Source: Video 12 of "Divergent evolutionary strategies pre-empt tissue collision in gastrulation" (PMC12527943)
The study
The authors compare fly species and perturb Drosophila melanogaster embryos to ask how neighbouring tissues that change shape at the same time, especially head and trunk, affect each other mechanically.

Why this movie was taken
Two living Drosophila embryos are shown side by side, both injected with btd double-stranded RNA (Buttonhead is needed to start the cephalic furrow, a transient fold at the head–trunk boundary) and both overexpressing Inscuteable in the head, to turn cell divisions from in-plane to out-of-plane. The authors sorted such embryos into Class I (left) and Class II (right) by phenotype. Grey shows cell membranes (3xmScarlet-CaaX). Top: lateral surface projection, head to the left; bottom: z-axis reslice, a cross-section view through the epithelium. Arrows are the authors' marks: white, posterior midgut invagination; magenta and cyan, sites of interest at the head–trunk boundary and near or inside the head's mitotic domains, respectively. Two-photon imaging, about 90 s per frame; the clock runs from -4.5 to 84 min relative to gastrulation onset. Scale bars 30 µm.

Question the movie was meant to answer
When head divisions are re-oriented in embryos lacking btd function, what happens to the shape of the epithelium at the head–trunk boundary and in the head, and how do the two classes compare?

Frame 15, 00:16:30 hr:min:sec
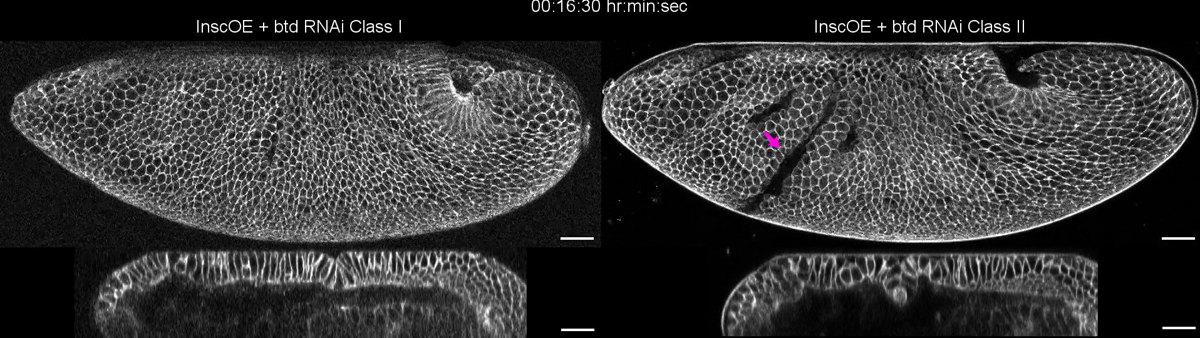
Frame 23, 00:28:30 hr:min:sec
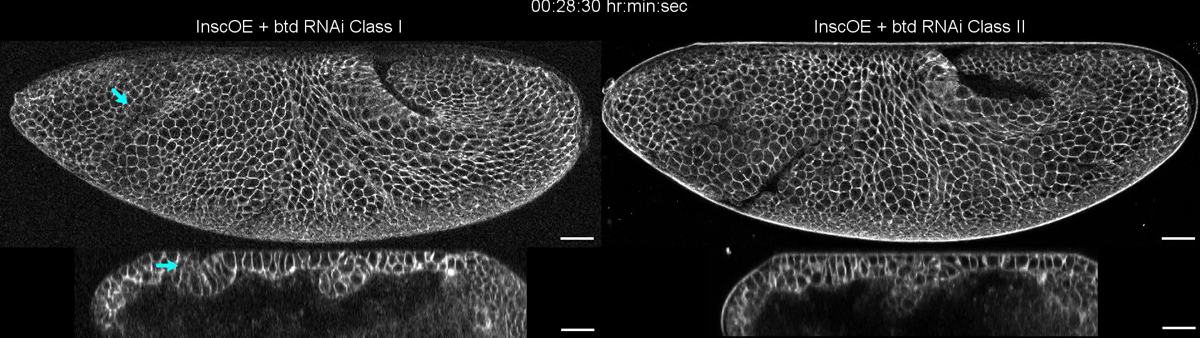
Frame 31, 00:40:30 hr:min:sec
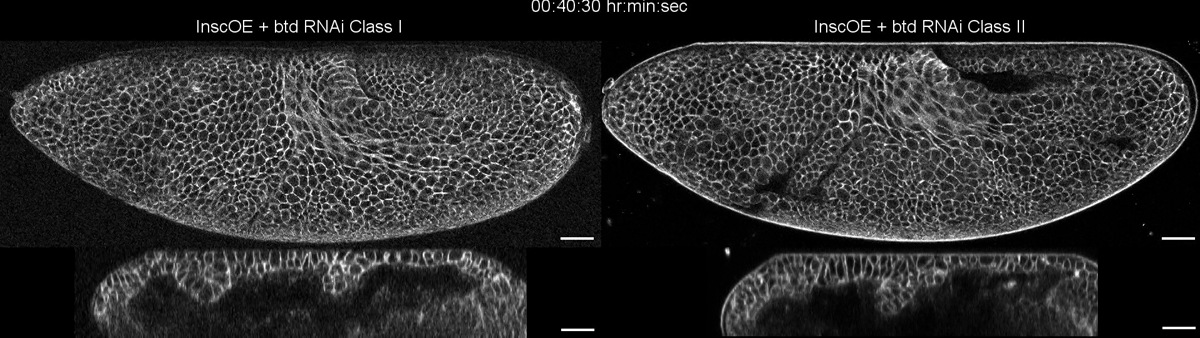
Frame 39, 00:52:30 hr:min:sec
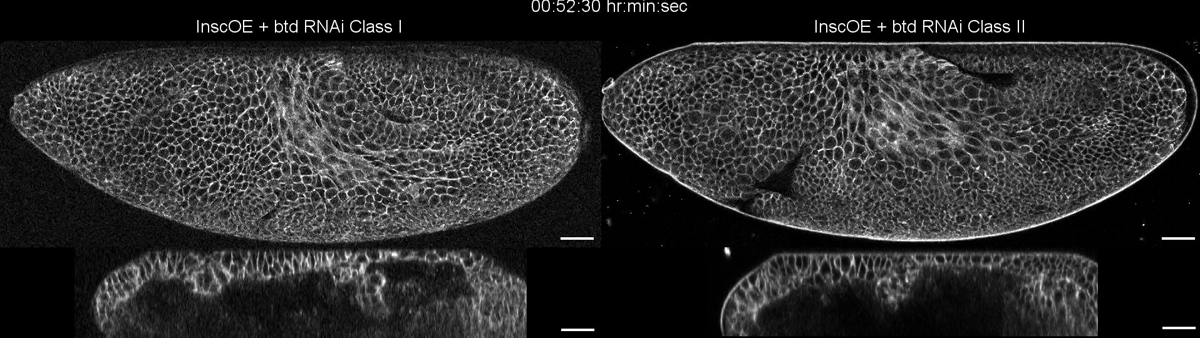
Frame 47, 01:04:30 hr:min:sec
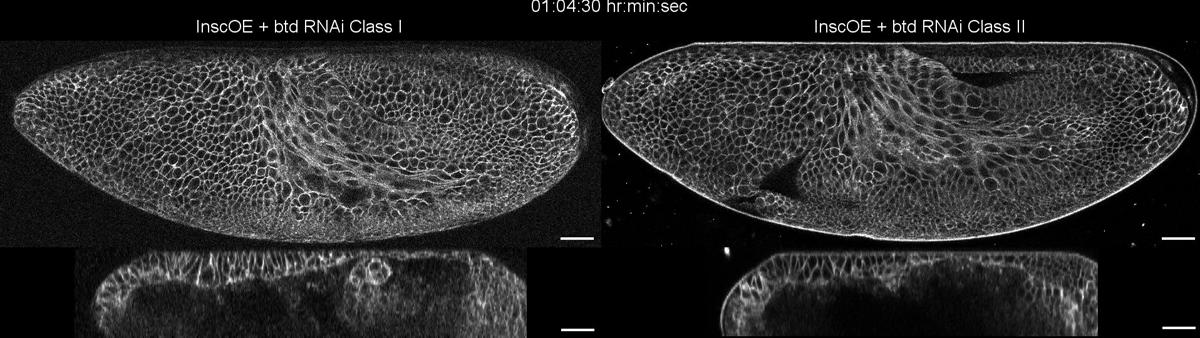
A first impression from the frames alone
A basal mass in the head forms, seals apically, then largely resolves into a columnar layer. Seen: the Class I head surface indents at 27–33 min. Cells beneath form a rounded mass several cells deep by 37.5–40.5 min. It shrinks through 52–58 min, and mostly columns remain at 64.5 min. Class II shows no comparable head mass in its reslice. Established: misplaced daughters can reinsert in some fly epithelia. Inference: cells placed basally by reoriented division, or stored in a sealed fold, may return to the layer, so the head tissue would buffer out-of-plane divisions instead of losing cells. Delamination, death or movement out of section remain possible.

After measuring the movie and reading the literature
A small head fold closes, then reopens
In one fly embryo, a lump of cells under the head surface behaves like a small fold that hides about 30 micrometres of surface and later gives it back, so its disappearance is not evidence that displaced daughter cells rejoin the layer.

First, what is missing. The test that would settle whether basal daughters return, 3D tracking of nuclei and junctions, cannot be run on this movie. My substitute, counting surface cells, was not decisive, and everything below concerns one Class I embryo.

The observation is there. Head cells behind the cyan arrow lengthen, tilt and bulge inward from about 24 min, form a mass three to four cells deep by 36-40 min, and are mostly columns near 65 min. Class II shows no such mass in its slice. The automatic depth trace shows the growth but not a clean late decline, and its outline is faulty late.

What was overlooked is how it ends. At 54-58 min an open notch with fanned cells sits over the mass. I located the slice line in the surface view and followed the tissue on both sides of the seam. In 3 of 3 neighbouring pairs the sides approach from 60-63 to 28-30 um and separate again to 55-62 um; 0 of 4 control pairs do so. The surface returns along a single line. That is what an opening fold does; cells inserting from below should spread the gain. The tracker also found openings of 17-22 px at visible Class II grooves in 2 of 3 rows, a partial positive control.

So reinsertion is not needed to explain why the mass vanishes. The stored-in-a-fold half of the first reader's inference is supported; buffering of out-of-plane daughters is untested. Surface cell counts across the seam end at 0.63-0.77 of the start in 9 of 9 segmentation settings, but two control patches give 0.74-0.87 and 1.22-1.63, following patch area, so I draw nothing from them. Sideways drift up to 19 px means the fixed slice does not follow the same cells.

Head grooves also occur without Insc overexpression: in eve1KO and btd mutant embryos of Videos 2 and 3, by eye, and in Extended Data Fig. 5d, where the authors mark them. Insc is thus not needed for a head fold in general; whether it shapes this one is unknown.

The paper already calls the mass a buckling between mitotic domains 1 and 5 and outlines it in Fig. 6e, and the companion reports that ectopic folds beside mitotic domains unfold quickly. What is left is a measured closing and opening of one such fold. A side point: the text assigns these bucklings to Class II and the reviewer reply to Class I.

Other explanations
1. Basal daughters reinsert and this alone makes the mass vanish: about 0.1; some reinsertion as well: cannot tell, about 0.3. The deciding test, 3D tracking with nuclear and junction markers, cannot be run on this movie. For: layered mass, InscOE, and surface gain alone could come from insertion. Against: the gain is on one line, not spread over the mass.
The cell count does not decide this. Late/early apical counts at the seam are 0.63-0.77 in 9 of 9 segmentation settings, but a control patch gives 0.74-0.87 and another 1.22-1.63. Counts roughly follow patch area (seam 1495 to about 1000 um2, controls about 740 to 600 and 710 to 900), so patch leakage is likely.
2. Movement out of the slice: contributes, about 0.5; not the whole story, since closing and opening are also in the surface view.
3. Basal daughters stay below or die: cannot tell with a membrane marker. A large round basal cell at frames 41-46 fits this or a dividing cell.
4. Normal MD9 out-of-plane division adds to the layered look: possible, untested; one sham embryo has a small rounded basal cluster at about 38-50 min by eye.
5. Imaging artefact: unlikely, about 0.03.

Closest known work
PMC12527943 (source, opened in passages): the same fold, named and outlined; its closing and reopening are not plotted in what I read. PMC12527948 (companion, opened in passages): ectopic folds in btd and eve mutants form between or next to mitotic domains and fold and unfold faster than the cephalic furrow. New here is only a surface measurement of one such fold under InscOE. PMC11075550 (not opened, search text only): out-of-plane cells reintegrate in follicular epithelium. PMC9262390 (not opened, search text only): planar Pins and division orientation in head mitotic domains.

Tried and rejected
Correction: my first hand-in named Videos 3, 4, 5 and 6 as opened; checks were Videos 6, 4, 2 and 11, and Video 3 was opened later. The apical-count argument for daughters remaining below is withdrawn. Five-seed flow replaced by; forward tracking into the closing seam failed with errors up to 17 px. Late basal-edge area not relied on. The Class II head grid for frames 12-28 has isolated steps of +7 px and -7 px, without a line across rows. Video 6 btd RNAi flattening by about 42 min and the Video 6 stg panel were judged by eye; Video 11 was looked at, not measured.

